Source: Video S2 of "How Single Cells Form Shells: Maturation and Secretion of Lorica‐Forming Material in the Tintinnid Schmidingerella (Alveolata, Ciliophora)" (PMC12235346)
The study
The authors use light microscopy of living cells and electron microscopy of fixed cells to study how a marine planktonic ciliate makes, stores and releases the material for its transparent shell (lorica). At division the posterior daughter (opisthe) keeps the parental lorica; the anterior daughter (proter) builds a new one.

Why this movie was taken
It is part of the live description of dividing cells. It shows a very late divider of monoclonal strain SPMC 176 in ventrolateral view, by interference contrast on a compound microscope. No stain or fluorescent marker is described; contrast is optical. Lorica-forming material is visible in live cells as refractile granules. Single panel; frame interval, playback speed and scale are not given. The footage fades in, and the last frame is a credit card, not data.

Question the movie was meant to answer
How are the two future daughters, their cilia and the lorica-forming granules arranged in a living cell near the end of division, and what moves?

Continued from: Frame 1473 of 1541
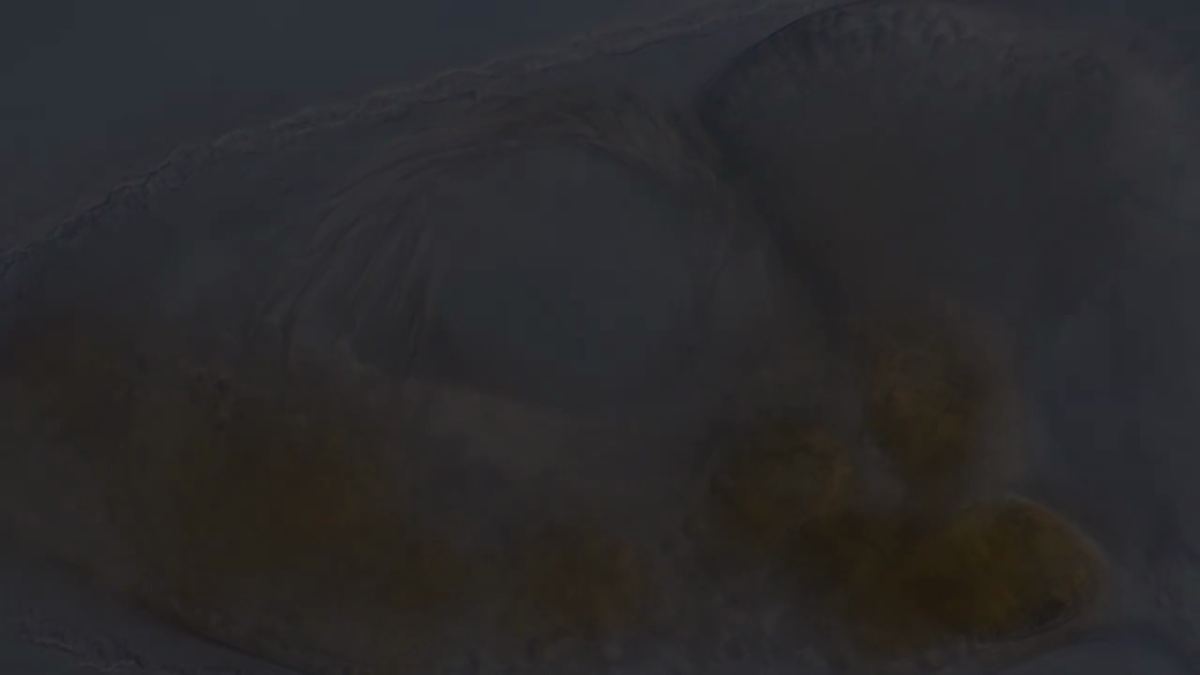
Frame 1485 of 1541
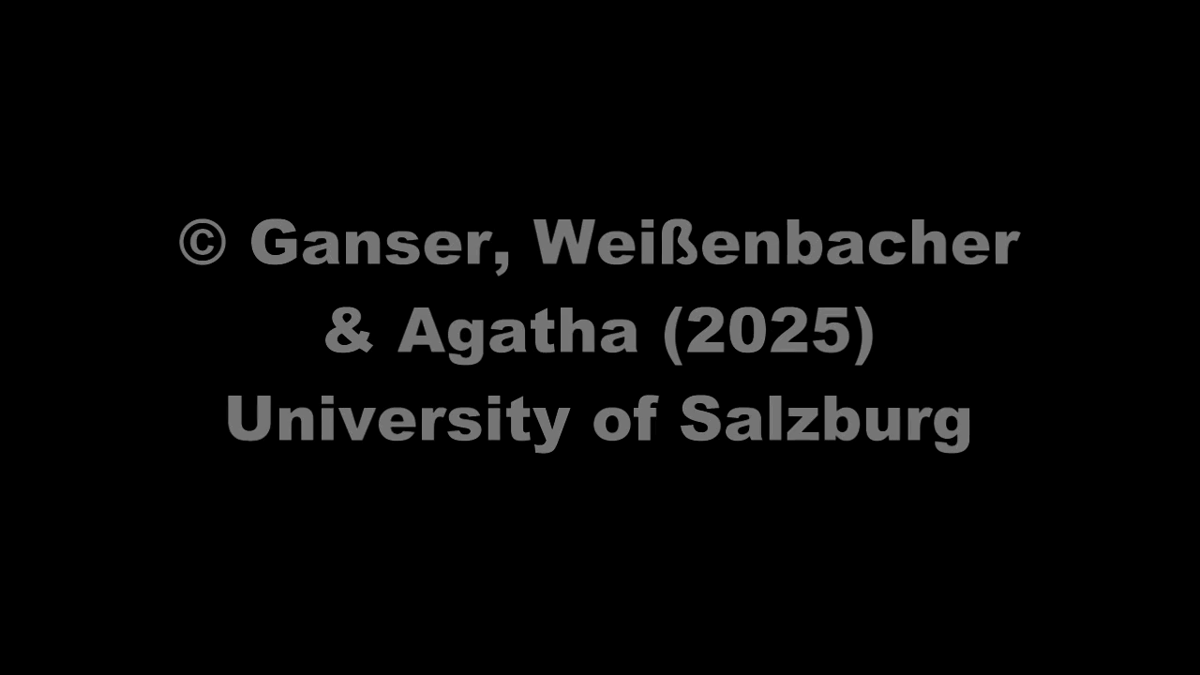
The two daughters are no longer in view: the credit card has replaced the footage, so this interval adds nothing about the cells, and their disappearance is neither separation nor departure.

What the movie leaves us with is a divider whose two daughters still share one lorica, each with its own beating membranelles. The opisthe's oral apparatus already moves before the proter leaves, with beating membranelles arched over a pumping oral surface; it may be getting ready to feed soon after separation, but no food was seen entering. The proter keeps a cortical store of refractile granules, probably lorica-forming, which is packed along its flank and apparently absent from its peristomial field. It rocked back and forth in the fixed shell, carrying the granules with it. Most other changes in the granules came from focus, and no secretion was seen.

The movie does not settle whether a cytoplasmic bridge remains, what the rounded granules beneath the opisthe are, or how the proter releases its store once free.

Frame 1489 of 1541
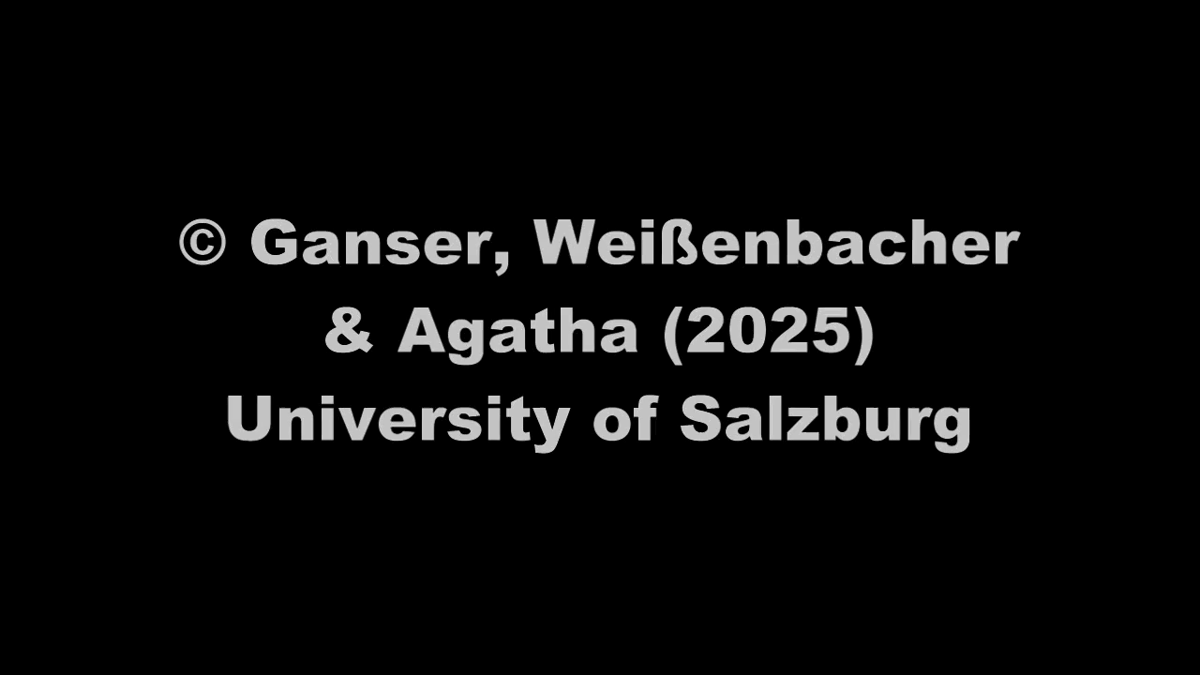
The ciliate is still out of view: only the credit card brightens over this interval, so nothing can be learned here about the daughters, their cilia or the proter's granules. The last evidence remains the end of the previous shot, with both daughters in one lorica and no secretion or departure seen.

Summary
A *Schmidingerella* cell nears the end of division inside one lorica. The proter sits at the opening with an apparent reserve of wall material; the opisthe lies behind it, with its own oral apparatus facing sideways (frames 69–73). Both daughters' membranelles change posture against stationary structures, so both sets are beating, probably by dynein-driven bending (proter, 465–493; opisthe, 73–77 and 1165–1473). The opisthe's membranelles arch over a clear, probably water-filled space, whose floor swells and drops repeatedly (about 1341–1473). The proter rocks back and forth in the fixed shell by up to most of a coarse granule's width (77–253, 489–985), its opening end moving about twice as far as its rear.

The focal plane passes out through the proter's granules and then the chambered wall (153–385), and partly returns before a cut (about 473–489). It then sinks through the granule layer, the opisthe's membranelle wreath and the food vacuoles (489–1465). Most apparent gains and losses of granules therefore reflect depth. The proter's rounded, refractile granules, probably lorica-forming, lie near its surface and ride with the cell. Neither secretion nor departure occurs before the fade-out around 1473. Frame numbers cannot be converted to real time.

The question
The movie answers this largely. The proter is anterior, with granules packed along its flank, fine ones bordered by coarse ones (205–253), and apparently absent from its oral field (1165, 1341). The opisthe is posterior, with a nearly complete wreath around a clear space (1165–1341). What moves is both sets of oral cilia, the opisthe's oral floor and the proter's whole body; individual granules are not seen to travel.

The mix of small and large granules matches stained very late dividers (PMC11853588), but identity still rests on appearance. Changing focus would hide slow granule transport. Pale continuity between the daughters and shared small movements across it (1240–1465) favour a dorsal cytoplasmic bridge, without proving one. Beat frequency, metachronal direction, secretion and final separation are not shown.

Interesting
The opisthe's oral floor pumps before the proter leaves, roughly every 15 to 30 frames. In living tintinnids such pumping is attributed to the endoral membrane (PMC7384128), so this organelle may already be beating. The movement is near certain; its driver and any role in feeding are guesses. High-speed imaging with fluorescent prey would test both.

The proter's rocking, largest near the opening, could come from membranelles tugging on a body still held at its rear, or from contraction. The movement is near certain, its cause is not. Recording body and ciliary motion together, before and after the daughters part, would separate these. Rocking could also help break the last link.

Rounded granules line the shell side near the apparent bridge and extend beneath the opisthe (1341–1465). They move with the opisthe's contents, not with the proter's granule-lined flank. They could be lipid or another reserve, or lorica material not yet moved forward; in stained cells just before fission the proter holds all of it (PMC11853588). A lipid dye, correlative electron microscopy and tracking until separation would distinguish these.

